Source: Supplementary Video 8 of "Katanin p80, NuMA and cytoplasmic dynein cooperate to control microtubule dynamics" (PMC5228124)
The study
The authors study p80 (gene KATNB1), the non-catalytic subunit of the microtubule-severing enzyme katanin. KATNB1 mutations in humans cause microlissencephaly, a small brain with an abnormal cortex. They use purified proteins, cultured cells, mouse embryonic brains, and induced pluripotent stem cells (iPSCs) from a patient.

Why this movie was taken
It is part of a live-imaging set comparing cell division in control and patient iPSCs. The cells here are human patient iPSCs carrying biallelic KATNB1 c.1A>G, which gives a p80 lacking amino acids 1-56. DNA is stained with Hoechst 33342 (blue) and microtubules with SiR-tubulin (red), both added to living cells before filming on an Olympus IX-83 microscope. There is a single two-colour panel. No clock or scale bar is visible in the first and last frames, and the frame interval and scale are not stated.

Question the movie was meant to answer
How do the DNA and microtubules of a patient cell behave over time during mitosis, and what is the timing of its stages?

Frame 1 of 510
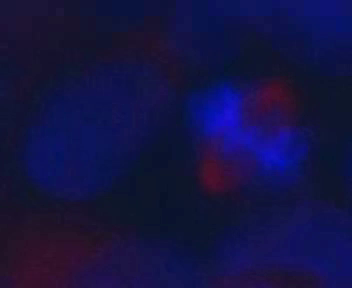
A human stem cell carrying the patient's KATNB1 mutation is already in mitosis, with its chromosomes condensed and a bipolar spindle in place. Hoechst-stained DNA forms a bright, uneven band, and SiR-tubulin concentrates in two masses on opposite faces of it, as expected of two half-spindles. The chromosomes therefore look gathered near the equator, but the band is bulky at both ends and thin in the middle. That fits late prometaphase or an imperfect metaphase plate, though blur or a tilted spindle could exaggerate the irregularity. The neighbouring cell's large, faint, smooth oval nucleus fits interphase, with decondensed chromatin.

Normally, microtubules capture kinetochores and motors align the chromosomes. The spindle checkpoint delays anaphase until the kinetochores are properly attached; cohesin is then cleaved and the sister chromatids part. In other work, dynein and NuMA gather microtubule minus ends into focused poles, and cortical dynein pulls on astral microtubules to position the spindle. Katanin severs microtubules, with p80 targeting and regulating its catalytic p60 subunit.

This p80 lacks its first 56 residues, so the movie asks whether the cell can hold its poles, align its chromosomes and enter anaphase on time. Mitotic entry was missed, so only the remaining stages can be followed, and without a frame interval only their relative durations.

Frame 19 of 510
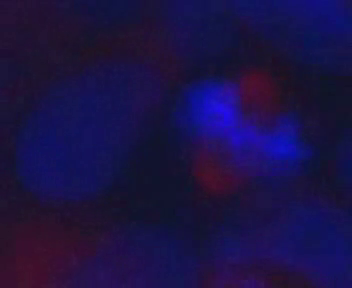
The cell is still held before anaphase: its chromosomes remain one connected mass between two half-spindles, and the poles have not moved apart. The spindle seems to have turned slightly, by roughly ten degrees, with the DNA band tilting the same way, so chromosomes and microtubules are moving as one coupled structure. Cortical dynein pulling on astral microtubules could produce such a turn, but so could the cell rolling or drifting, since the neighbouring nucleus also shifts.

The chromosome band is still irregular, with a bulky lobe at each end, which favours incomplete alignment over a tight metaphase plate. Unattached kinetochores would probably keep the checkpoint active, though a tilted plate could look similar. The half-spindle on the side that swung looks narrower, perhaps from microtubule reorganisation or a change in focus. All this appears in one step between unchanging views, probably a single new time point, so its speed cannot be judged.

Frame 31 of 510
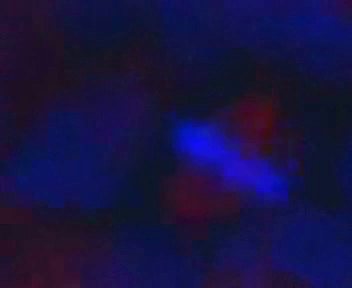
The chromosomes are now gathered into a true metaphase plate. The two bulky lobes and thin waist have given way, over two new time points, to a narrower, straighter and more even DNA bar, thinner by about a third than at the start, with a half-spindle on each face. This supports the earlier reading of incomplete alignment: kinetochore microtubules and motors have probably drawn the outlying chromosomes to the equator. A tilted plate turning edge-on could look similar, and compression makes the newest outline less certain.

So despite lacking the p80 N-terminus, this cell can keep a bipolar spindle and congress its chromosomes; whether it does so at normal speed cannot be judged here. The sisters have not separated, so the checkpoint may still be active or only just satisfied. The lower half-spindle looks diffuse only in the newest, heavily compressed view, so this says nothing about pole focusing. The whole spindle has shifted, and the neighbour's nucleus has shifted somewhat too, so cell or stage drift is likely.

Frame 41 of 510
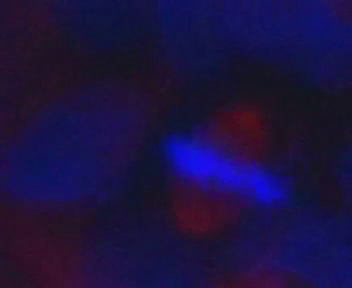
The cell stays in metaphase, and its spindle turns as a unit. The Hoechst-stained plate and the line joining the two SiR-tubulin masses swing the same way by roughly ten degrees, so the plate stays roughly perpendicular to the spindle axis. That suggests kinetochore microtubules hold the chromosomes firmly between the poles. The neighbouring nucleus barely moves, so stage drift alone cannot explain the turn. Uneven dynein pulling on astral microtubules is a plausible cause, but rolling of the rounded cell is not excluded, and one small turn does not show a positioning defect.

The turn comes in one step after a static view, so its speed is unknown. The plate remains a single bar, thicker at one end, and the poles have not clearly moved apart: anaphase has not begun. The lower half-spindle is compact, so its pole shows no sign of poor focusing here.

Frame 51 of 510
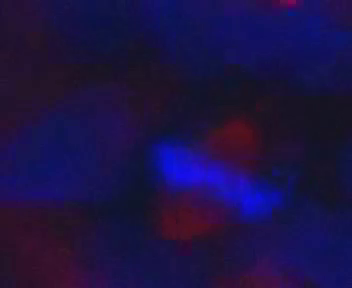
The cell remains in metaphase, with its chromosomes still in one plate and its spindle length essentially unchanged. After a static stretch, the plate and both half-spindles shift together in one step, and the interphase neighbour's nucleus moves much the same way. Drift of the stage or the colony therefore explains most of the movement. Any further turn is only a few degrees, too little to suggest new cortical pulling.

The plate now looks thicker and lumpier at its ends. Chromosomes oscillating about the equator, or a slight tilt of the plate, could do this, but so could compression in this newly changed view, so it is not evidence that alignment has been lost. Faint DNA signal beside one end is too weak to call an unaligned chromosome.

No gap splits the plate and the poles have not moved apart, so sister separation is not yet visible. Cohesin probably still holds the sisters together, but whether the checkpoint is active cannot be seen here.

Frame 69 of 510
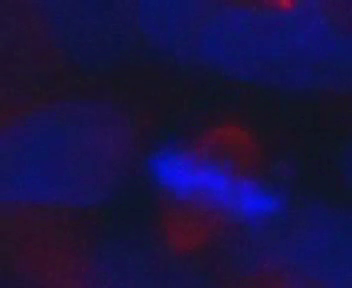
The cell is still in metaphase, and its spindle shifts again as one body while the half-spindles change shape. After a static stretch, the plate and the axis between the two SiR-tubulin masses swing the same way in one step, but only by about three degrees, close to the limit of what can be measured. The interphase neighbour's nucleus shifts and settles too, so colony movement may contribute alongside any dynein pull on astral microtubules.

The upper half-spindle now forms a broad dome, brighter along its polar rim than near the plate, whereas the lower one tapers toward its pole. The dome persists after it appears, so compression alone is unlikely. A broad, loosely gathered pole could give it, which would matter for a p80–NuMA–dynein defect, but a spindle tilting through focus would also make the two halves look unequal.

The DNA remains one uneven bar, with a very faint smudge beyond one end that could be out-of-focus DNA. The poles have not clearly separated, so anaphase has not started.

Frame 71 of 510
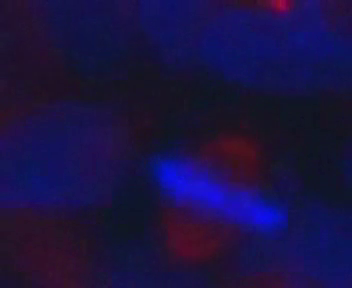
The cell is still in metaphase, and its chromosomes now form a straighter, more even plate. The thicker, notched bar becomes a smoother one in a single step. Kinetochore microtubules and motors may be balancing the chromosomes more tightly at the equator, but a plate turning edge-on would look the same.

Plate and half-spindles also move together by a small distance, with only a few degrees of turn at most, while the neighbouring interphase nucleus stays nearly in place. Stage drift alone therefore does not explain the shift. The spindle may be moving within its cell, perhaps under uneven cortical dynein pull, or the whole rounded cell may be moving, since its edge is unlabelled.

The half-spindles change shape too: the upper dome loses its bright rim and narrows, while the lower one becomes broader and rounder. This reversal weakens my earlier suggestion of a loosely gathered upper pole and favours spindle tilt or focus. The poles are no farther apart and the plate is unsplit, so anaphase has not begun.

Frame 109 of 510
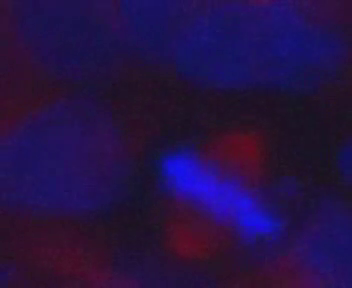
The patient cell stays in metaphase, and its spindle now turns steadily in one direction. The chromosome plate rotates by roughly ten degrees over several small steps, and the line between the two half-spindles follows by a smaller, less certain amount. Kinetochore microtubules probably still couple the chromosomes to the poles.

A sustained imbalance in dynein pulling on astral microtubules could drive such a turn, but so could the cell rolling within a crowded colony. The interphase neighbour's nucleus becomes rounder and taller, and the nucleus above moves sideways, so the surrounding cells are moving too. Rotation alone is not evidence of defective positioning.

The faint DNA smudge near one end of the plate stays nearly in place as that end swings away. It may be out-of-focus DNA or, less securely, an unaligned chromosome that could keep the checkpoint active. The plate shows no split and any gain in pole separation is too slight to trust, so anaphase has not begun.

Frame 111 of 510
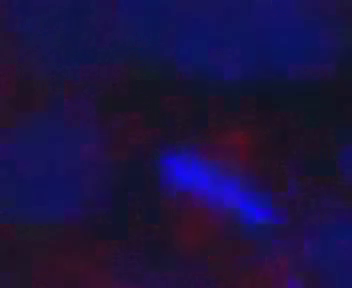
The cell remains in metaphase, with its chromosomes in one unsplit plate between two half-spindles that have not clearly moved apart. The steady turn of the previous interval does not continue: the newest step probably carries plate and spindle axis back the other way by about five degrees. Such small reversals fit a spindle rocking within its cell, or the cell itself rocking, better than a steady one-way pull.

The plate looks slimmer and the SiR-tubulin signal drops in both half-spindles, but this newly changed view is heavily compressed and the signal also flattens across the surrounding cells. Neither is evidence of tighter chromosome packing or of spindle microtubules depolymerising. The faint DNA smudge near the plate's end blurs out in the same view, so its apparent loss says nothing about whether a chromosome has aligned or the checkpoint is satisfied. Anaphase is still not visible.

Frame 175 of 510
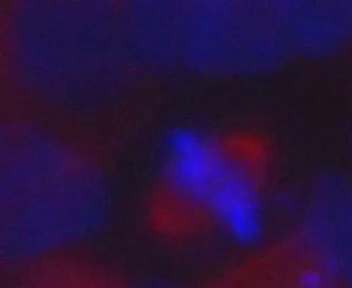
The cell stays in metaphase and makes its largest spindle turn so far, roughly 20 to 25 degrees. The turn builds over several consecutive steps, then largely stops. The chromosome plate and the line between the two SiR-tubulin masses swing the same way, so kinetochore microtubules probably still couple chromosomes to both poles. The neighbouring interphase nuclei show no comparable rotation, which rules out simple stage drift. Unbalanced cortical dynein pulling on astral microtubules is plausible, but the whole rounded cell could have rolled.

The plate changes too: a narrow waist appears between two lobes, then the middle broadens and dims. Chromosomes may be spreading about the equator, or the plate may be tilting toward the viewer. There are no parallel sister sets and the poles are no farther apart, so anaphase has not begun.

The faint DNA smudge remains beside the plate as a small round body and does not swing round with it. That makes a chromosome attached to this spindle less likely, although an unattached chromosome or DNA in a neighbouring cell remains possible.

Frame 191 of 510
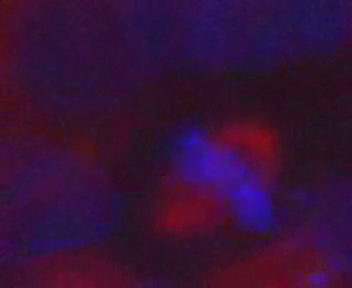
The cell is still in metaphase, and its chromosomes are regathered into one continuous plate. After a static stretch, the dim middle of the plate fills in within a single step and the DNA becomes a slightly bent bar, bulging toward the upper pole. Chromosomes may have shifted about the equator under uneven kinetochore pulls, but a small change in plate tilt or focus would look the same. Either way, the dim middle noted before was not the start of sister separation.

The plate also turns back by about five degrees, against the large turn just made, while the line between the half-spindles barely changes. Much of the sideways shift is shared with the neighbouring nuclei, so colony or stage drift explains most of it.

In the newest view Hoechst dims and SiR-tubulin strengthens across the neighbours as well, so neither shows chromatin decondensing or microtubules assembling. The plate's ragged outline there is probably compression. The poles are no farther apart, so anaphase is not visible, and the faint DNA smudge remains unresolved.

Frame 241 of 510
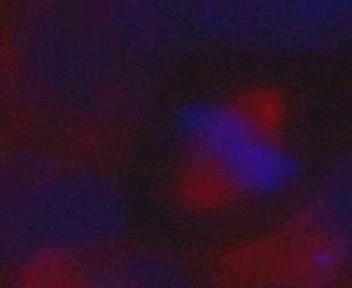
The cell is still in metaphase, and its spindle rocks back by a modest amount over several steps. The chromosome plate swings by about five to ten degrees and the line between the half-spindles by about ten, so the plate stays close to perpendicular to the axis and chromosomes and poles still turn together. Cortical dynein on astral microtubules or rolling of the rounded cell could drive this.

The half-spindles also draw nearer in view by about a tenth while the plate broadens and blurs. A spindle tilting out of the focal plane would do both at once, and is likelier than a real shortening. It would also explain why the upper half-spindle narrows from a broad cap to a compact mass, so that change again argues against a fixed, loosely focused pole.

Hoechst brightens and then fades in the neighbours too, so this does not show chromatin decondensing. The plate contains no gap: metaphase persists, but whether it is prolonged needs a time scale. The faint smudge stays where it was while the spindle moves up to it and away from its old place, then is lost as Hoechst fades everywhere. It therefore does not behave like a chromosome carried by this spindle.

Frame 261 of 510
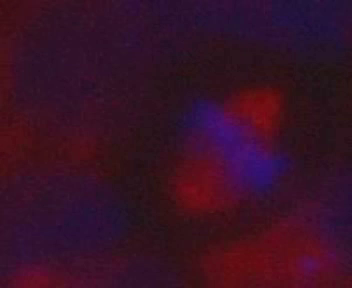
The cell remains in metaphase, and its chromosome plate resumes its earlier direction of turn by about six degrees, mostly in the last step after a static stretch. The poles keep nearly the same axis, so the plate stays within about ten degrees of perpendicular to the line between the two SiR-tubulin masses rather than becoming squarer to it. Chromosomes may be shifting slightly between the poles under uneven kinetochore pulls, although a tilting plate could also look narrower and turned. The accompanying sideways shift is partly drift, since the compact DNA spot in the nearby cell moves the same way.

The upper half-spindle spreads again into a broad wedge, so its earlier narrowing was not lasting pole focusing. SiR-tubulin rises and then partly falls across neighbouring cells too, so spindle microtubule mass need not have changed.

The plate is thicker and unevenly lobed at one end but has no through-going gap, and pole separation is essentially unchanged, so sister separation is still not visible.

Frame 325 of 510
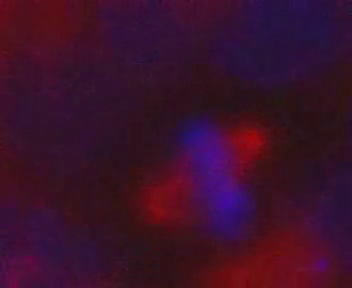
The cell is still in metaphase and makes another large spindle turn: the chromosome plate swings by roughly 20 to 25 degrees and the line between the poles follows the same way by perhaps 15 to 20. The turn is halting at first and then builds over the last few time points. Kinetochore microtubules probably carry the chromosomes round with the poles. The spindle shifts in a different direction from the nearby compact DNA spot, so uniform stage drift cannot explain this. However, the nucleus above advances in much the same direction as the spindle, so crowding may be shifting or rolling the whole cell. Uneven cortical dynein pull remains possible.

The plate first broadens and blurs, then becomes a longer, straighter bar. A small lobe that jutted from its lower end toward the upper pole is no longer distinct, so chromosomes there may have been drawn into line, though plate tilt could hide them.

The upper half-spindle becomes compact again and the lower one tapers outward, further evidence against a fixed, unfocused pole. The poles look slightly farther apart, but only back to their spacing earlier in metaphase, as expected if the spindle is returning to the focal plane. No gap splits the plate, so anaphase has not visibly begun.

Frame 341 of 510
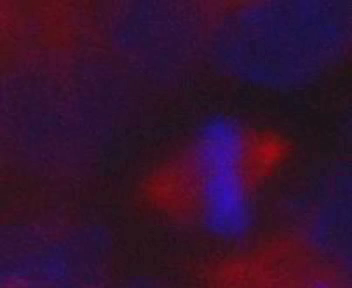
The cell is still in metaphase, and its spindle turns again as one body, by roughly 15 degrees. The Hoechst-stained plate and the line between the two poles swing the same way by similar amounts, a little at first and then mostly in the newest step. Kinetochore microtubules are therefore probably still carrying the chromosomes round with the poles. The compact DNA spot in the nearby cell moves in a different direction from the spindle, so uniform drift cannot explain the turn. Uneven cortical dynein pull or rolling of the rounded cell could.

The chromosomes now form a slimmer, straighter plate, and both half-spindles taper outward. This could be tighter alignment and gathered microtubule minus ends, or a spindle coming flatter into focus. Either way, the p80 truncation has not prevented a compact bipolar spindle here.

Hoechst strengthens in the neighbours too, so the brighter plate does not show further condensation. Pole separation is essentially unchanged and no gap splits the DNA, so sister separation is not yet visible.

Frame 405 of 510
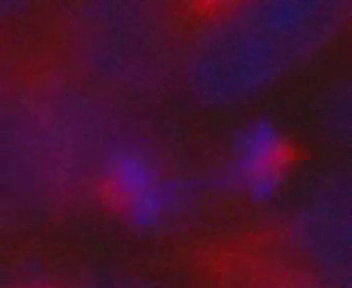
The patient cell has entered anaphase: its sister chromatids separate and move to opposite poles. The plate stays intact for several time points, abruptly widens into a block at one, and by the next has resolved into two DNA sets, each facing its own pole. Satisfying the checkpoint has probably let APC/C activate separase, which cleaves cohesin. This makes it less likely that the earlier smudge was an unattached chromosome.

Each set closes on its pole to half the starting distance or less (anaphase A) as kinetochore microtubules shorten. The poles also move apart by about half (anaphase B), beginning as the plate widens and continuing at each step, probably through midzone sliding and cortical dynein pull. The p80 truncation has therefore not blocked either movement here. Separation takes far fewer frames than the recorded metaphase, but whether metaphase was prolonged needs a time scale and controls.

Segregation is not clean, however. The two sets stay joined by DNA near one end as they part, and this is then drawn into a thin, straight Hoechst-stained thread running from one set to the other. SiR-tubulin shows no matching line, so it is a chromatin bridge or strongly stretched chromosome arms rather than midzone microtubules. Sisters still entangled or fused would give this. No cleavage furrow is visible.

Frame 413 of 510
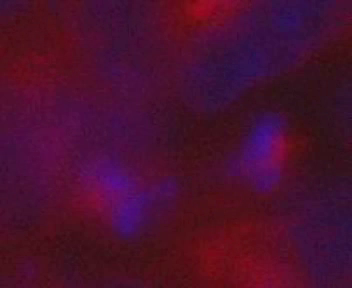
The cell moves further into anaphase: after a static stretch, the two chromatid sets draw apart by roughly another 15 per cent in the newest step. The SiR-tubulin masses at the poles also separate, but by less and with less certainty, so spindle elongation and continued poleward movement probably both contribute. Midzone sliding and cortical dynein remain likely drivers, though neither is seen directly.

The DNA thread between the sets is no longer continuous. A short Hoechst-stained arm now trails from one set toward its sister, with a weaker stub facing it across a gap that is nearly empty. The chromatin bridge has therefore probably resolved, snapped or thinned below detection as the sets pulled away, leaving stretched arms recoiling on each side. In normal cells topoisomerase II and the PICH helicase help to untangle such links. Bridges and lagging chromosomes also occur in unmutated human pluripotent cells (about 8 and 22 per cent of divisions in one line; PMC6411485), so one event cannot be attributed to the p80 truncation.

The right-hand pole loses its bright point while neighbouring microtubules do not dim, so its microtubules may be shortening or tilting out of focus. No cleavage furrow is visible.

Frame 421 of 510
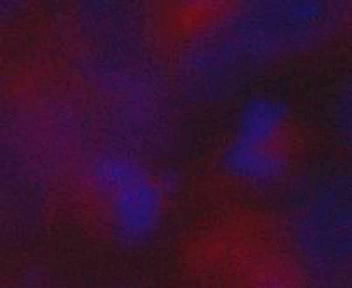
The two chromatid sets have stopped drawing apart and are reshaping near their poles, which fits late anaphase passing toward telophase. After a static stretch, one step leaves their centres slightly closer, by roughly a tenth, while the polar SiR-tubulin masses stay about as far apart. Tilt or refocusing could explain the approach, but easing poleward pull as kinetochore microtubules disassemble is also possible.

The right-hand set now bends around the microtubules at its pole in a clear C, and the other becomes a thicker curved bar. In other cells, anaphase sets often curve this way because kinetochores lead around the pole before the chromosomes merge into a nucleus. The blurring does not establish decondensation.

The trailing Hoechst knob is smaller and fainter beside its set, so it may be rejoining it; a lagging chromosome or defocus remains possible. No continuous bridge is visible. SiR-tubulin dims in neighbours too, so spindle disassembly cannot be inferred, and no furrow or midbody is resolved.

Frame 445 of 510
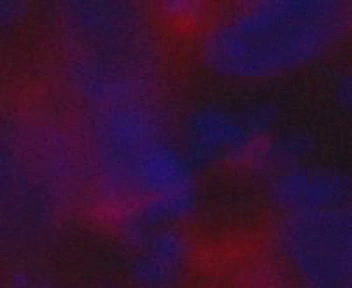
The daughter cells are probably in telophase: their chromosomes regroup while the remaining microtubules are gathered into a bundle that joins them. After a static stretch, two steps replace the separate polar SiR-tubulin masses with one thin, slightly curved strand. It runs continuously from a brighter wedge beside the left DNA to a bright tip beside the right DNA, and is nearly as long as the poles were apart. It is faintest in the middle but does not break there. Interpolar midzone microtubules drawn together by a closing furrow would look like this, so an early intercellular bridge is likely, although the strand's ends may include remnants of the poles.

The compact DNA sets become dimmer and softer, and the right-hand C becomes an oval set back from the strand's tip, then a faint, lobed patch. Chromatin decondensing inside new nuclear envelopes would do this. However, a neighbouring interphase nucleus sharpens meanwhile, so part of the change is focus or daughters moving in depth.

The DNA masses appear closer, by about a third at the first step. Relaxing, re-spreading daughters can draw nuclei together, but the left mass overlaps another nucleus's signal, so its identity and this distance are insecure. No midbody or furrow is resolved, so cytokinesis is unproven. The trailing knob is no longer distinguishable; whether it rejoined its set cannot be told.

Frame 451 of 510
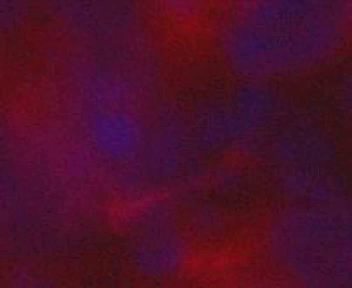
The daughters are probably still in telophase, and the microtubule bundle between them persists and shortens. After a static stretch, one step sharpens its left end into a narrow, bright wedge. A thinner line continues from the wedge to the right-hand end, now a rounder patch, and the whole strand is somewhat shorter, by roughly a tenth. Antiparallel midzone microtubules being compacted by a closing furrow would look like this, and survival of the strand across a change of focus makes a real bundle more likely than chance overlap. No midbody or furrow is resolved.

The DNA mass beside the left end is no longer distinct, and a compact spot stands farther from the bridge. The daughter nucleus may have moved away, which would undo the apparent approach noted before, but faint DNA already lay near there, so this could be another nucleus. The right-hand DNA fades into haze. Hoechst dims and SiR-tubulin rises in neighbours too, so neither decondensation nor new microtubule assembly can be inferred.

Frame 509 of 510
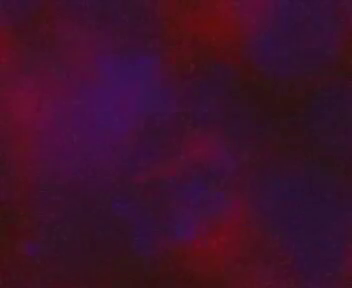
The daughters remain joined by a bundle of microtubules, which fits late telophase with an intercellular bridge. The SiR-tubulin strand is continuous at every time point and shortens by roughly 40 per cent. Its left wedge shrinks while its right end becomes a broader, brighter patch. Midzone microtubules compacted into a bridge, with those at the far ends disassembling, would do this, but a strand tilting in depth could also look shorter. The line keeps its contrast against its surroundings although SiR-tubulin dims in the neighbours, so it has not clearly been dismantled or cut.

Above the strand, a compact DNA spot enlarges into a broad, faint mass, and irregular Hoechst signal appears below its right end. These could be daughter nuclei decondensing, but neither can be traced securely to an anaphase set, and defocus is likely.

In human cells spastin cuts bridge microtubules before abscission (PMC10908825). In rat cells katanin p60 also aids cytokinesis, but apparently without binding p80 at the midbody (PMC3841192), so a p80 truncation need not affect this step directly. Here no midbody, furrow or cut is resolved, so the recording shows chromosome segregation despite the p80 truncation, but not completed cytokinesis.

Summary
A human stem cell carrying truncated p80 aligns its chromosomes, holds them at the equator for most of the recording and then separates them, with a transient DNA bridge. The picture changes about every ten playback frames, giving 51 time points. At frames 1–19 the DNA forms a lobed mass between two half-spindles, fitting late prometaphase. By frame 31 kinetochore microtubules and motors have probably drawn it into a metaphase plate, which persists to frame 380 while the spindle rocks and turns. At frames 381–390 the plate widens, and from 391 two chromatid sets part, presumably after separase cleaves cohesin. The sets near their poles (anaphase A) while the poles move apart by about half (anaphase B). A Hoechst-stained thread joins the sets at frames 401–410 and is broken by 413. Separation stops by 421. From about frame 431 a continuous SiR-tubulin strand links the daughters, probably a bundled midzone becoming an intercellular bridge; it shortens to the end. The daughter nuclei cannot be traced securely, and no furrow, midbody or abscission is resolved.

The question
The movie answers this partly. The truncation did not block a bipolar spindle, a plate (frame 31) or segregation (391–420) in this cell. Metaphase lasts about 35 time points and anaphase about five, so metaphase is probably prolonged: the ratio is about 7 to 1, against mean durations of 9.8 and 4.3 minutes, about 2.3 to 1, in normal human pluripotent cells (PMC6411485). In the paper's control movie two cells hold a plate for only about three and five time points, but that comparison counts only if both movies share a frame interval, which is not stated. The supplement labels this movie prolonged prophase; prophase is not recorded here, and what is long is metaphase. Absolute durations, mitotic entry and abscission are missing. Linking a delay to KATNB1 needs more cells. It also needs imaging controls, because strong illumination prolongs mitosis (PMC10620154) and SiR-tubulin is a taxane-based probe (PMC6994698) that could do so too.

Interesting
First, the spindle does not hold its orientation. Its axis turns about ten degrees one way by frame 70, then about 25 back by 180, partly reverses until about 240–260, and finally turns 35 to 40 degrees by 380; the plate goes with it. Poor cortical anchoring or unbalanced dynein pull could cause this. The turning is fairly certain; its cause is not, because the cell may roll. Label the cortex and centrosomes, compare controls, and restore full-length p80.

Second, a DNA thread spans the anaphase sets (401–410) and breaks, leaving a trailing arm that shrinks by 421. I am confident that it is DNA, and less sure whether it is a chromatin bridge or stretched arms. Normal pluripotent cells show such errors too, so frequency matters. Image H2B with a kinetochore marker, stain for PICH, and count micronuclei in control and patient cells.

Third, the half-spindles switch between broad and compact (frames 69, 71, 241, 261, 325). Pole focusing may fluctuate, relevant to p80–NuMA–dynein. Spindle tilt is likelier, at least around frames 220–260, when the poles look closer and the plate wider; confidence is low. Three-dimensional imaging with NuMA and centrosome markers would decide.

